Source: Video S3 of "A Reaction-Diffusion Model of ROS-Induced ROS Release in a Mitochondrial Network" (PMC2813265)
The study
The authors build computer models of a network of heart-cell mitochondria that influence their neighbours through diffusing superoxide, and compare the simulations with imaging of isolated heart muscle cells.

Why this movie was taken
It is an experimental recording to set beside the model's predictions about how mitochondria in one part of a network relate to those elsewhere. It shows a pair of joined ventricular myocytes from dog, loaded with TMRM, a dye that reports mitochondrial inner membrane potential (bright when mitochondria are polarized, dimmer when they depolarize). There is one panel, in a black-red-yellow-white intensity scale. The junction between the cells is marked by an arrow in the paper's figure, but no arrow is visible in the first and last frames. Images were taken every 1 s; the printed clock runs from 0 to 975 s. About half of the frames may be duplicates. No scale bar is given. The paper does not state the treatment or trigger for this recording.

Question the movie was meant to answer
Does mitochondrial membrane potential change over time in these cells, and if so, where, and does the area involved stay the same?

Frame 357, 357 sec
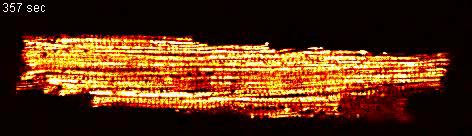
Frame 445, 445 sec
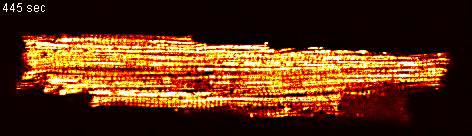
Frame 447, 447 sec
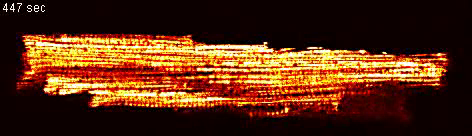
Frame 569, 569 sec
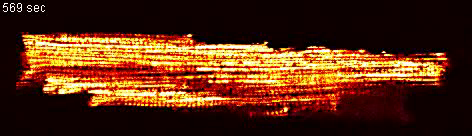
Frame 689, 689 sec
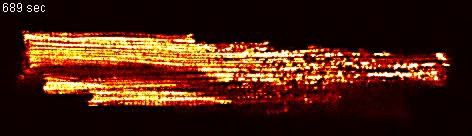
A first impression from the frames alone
Extent and duration switch together as two discrete modes. Local losses last about 5 s and stop at the outer third. From 545 s most losses reach mid-pair and last 15 to 19 s, with one return to the local mode at 632 s. Gradual recruitment would give intermediate sizes and durations, and none was logged. Inference: either a threshold in scavenging capacity or network coupling is crossed, or a second, slower-resetting group of mitochondria is recruited. The outer third also stays failed longer in wide losses, so duration seems to depend on the size of the failing group and not only on the organelle. The background does not predict a two-state switch.

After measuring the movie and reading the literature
Heart-cell power failures jump from local to cell-wide
In one dog heart cell, 10 measured losses of mitochondrial voltage that stayed near one end lasted about 5 to 8 seconds, while 8 that filled the cell up to its neighbour lasted about 16 to 21 seconds in the same pixels, with a single return to the short, local form.

What cannot be tested comes first: nothing in this movie measures oxidants or scavenging, there is one cell and one reversion, and the paper's other three movies hold no comparable train. The cause of the switch is therefore inference.

The movie shows two joined dog heart cells in which mitochondria of the right cell repeatedly lose and regain membrane potential. The first reader proposed two kinds of loss, small and short or large and long. I measured the events with the quiet left cell as a control.

The two kinds are there. Local losses at 386, 462, 496 and 634 s stay in the outer part of the right cell. Those at 550, 602, 690, 734, 786, 840 and 906 s all run to column 210 (7 of 7), the border with the neighbour; no counted event stops between columns 300 and 210. In identical outer-third pixels, 10 of 10 local losses last 4.8-8.4 s and 8 of 8 wide ones 16.3-20.7 s, whichever of three events defines the pixels. The left cell changes by 0-1%, so focus does not explain the difference.

The states are not pure. Local losses lengthen from 5-6 to about 8 s before the switch, and wide ones from 17 to 21 s without growing. The single size of wide losses is partly a ceiling set by the cell border. Some early events are blurred by focus, and faint late disturbances were judged defocus and left out.

The likeliest account is an excitable network: the outer end triggers, the wave dies out until the rest of the cell nears threshold, then spreads to the border, and a larger releasing group holds its members down longer. The border zone falls last in 7 of 7 measurable wide losses. The reversion began about 18 s after a wide loss recovered, but rest does not decide the mode: 459 s was local after 74 s, and 495 s was local while 729 s was wide after equal rests. A slower-resetting inner group remains possible, since the border zone recovers last in 4 of 7; its own time depolarized, though, is shorter than the outermost zone's in 7 of 7. The last-in, first-out recovery of the paper's Fig. 2G is not seen here.

The source paper reports the growing area and its border limit, and calls the growth gradual. Other work links larger clusters to slower cycles and models extent and duration rising in small steps. What is left as new is the gap in size, the same-pixel doubling of duration and one reversion: a useful new case of a known kind.

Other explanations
1. Gradual recruitment, the paper's wording. For: local duration rises from 5-6 to about 8 s before the switch; Fig. 8D shows three sizes. Against: no front stopped between columns 300 and 210, and 634 s was local between wide events. 15% as sole account.
2. Anatomical stops at a nucleus-like patch (about column 295) and at the cell border (210). For: the wide limit is the border. Against: local edges vary from 300 to 375; wide waves show no visible pause there at 2 s sampling. The border explains the fixed wide size, not the change of mode. 10% as the full cause.
3. A second, slower-resetting group holds the rest down (first reader's alternative). For: the zone next to the border recovers last of all zones in 4 of 7 wide events. Against: the outermost zone is last in the other 3, and the border zone's own time depolarized is shorter than the outermost zone's in 7 of 7. 20%; not excluded. In my first version I said the outer third often recovers last; the count does not bear that out.
4. Focus, shape change or display scaling. Changes at 447-459 s and part of 690 s affect both cells. Against as the cause: neighbour at 0-1% in wide events measured. Below 5%.
5. Imaging light damage as the slow driver. For: the lower right of the cell is lost progressively. Not testable without a light-dose control; compatible with the best explanation.

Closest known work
PMC2813265 (source, opened): same movie; growth to the cell border, called gradual; no durations or reversion found.
PMC4151091 (opened; nearest for duration against size): cardiac mitochondrial clusters; larger clusters oscillate more slowly, citing Kurz 2010, and more prolonged, incomplete repolarization is proposed for larger clusters. Differs: continuous relation across cells, not a jump within one cell in the same pixels.
PMC7519669 (opened; nearest model): extent grows by 2-4 mitochondria per cycle, wave time rises from 3 to 5 s, and rising depolarization duration is said to be seen in experiments; last-in, first-out recovery. Differs: small steps, no jump with reversion in the parts read, and a recovery order not matched here.
PMC7077512 (opened, passages): mitochondrial criticality; local events become cell-wide at a percolation threshold after a laser flash. Differs: no local-wide-local-wide sequence found in the passages read.
PMC8551757 and PMC9852550: not opened, search results only.
Left as new: the size gap, the doubling of duration in identical pixels, and one reversion, in one cell.

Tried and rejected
Dark-pixel fraction against a running baseline: focus-sensitive, so the neighbour was subtracted. Correlation with a local median image: confirms extent, but long events leak into the median and durations become unreliable. Mask-free durations: fail for short weak events. Event-specific masks: contaminated at 234 and 244 s, replaced by fixed masks. Possible late partial events at 808-814, 866 and 942 s: frames look like defocus rather than mottled loss, so not counted; if any were real partial events the two classes would be less clean. Missed events at 405-441 and 515-535 s: none seen. Rest interval as sole switch: rejected (459 s; 495 against 729 s). My first statements that local events do not last about 5 s, and that the outer third often recovers last, were corrected by a check. A steady inward creep of local events is not claimed: edges vary unevenly.

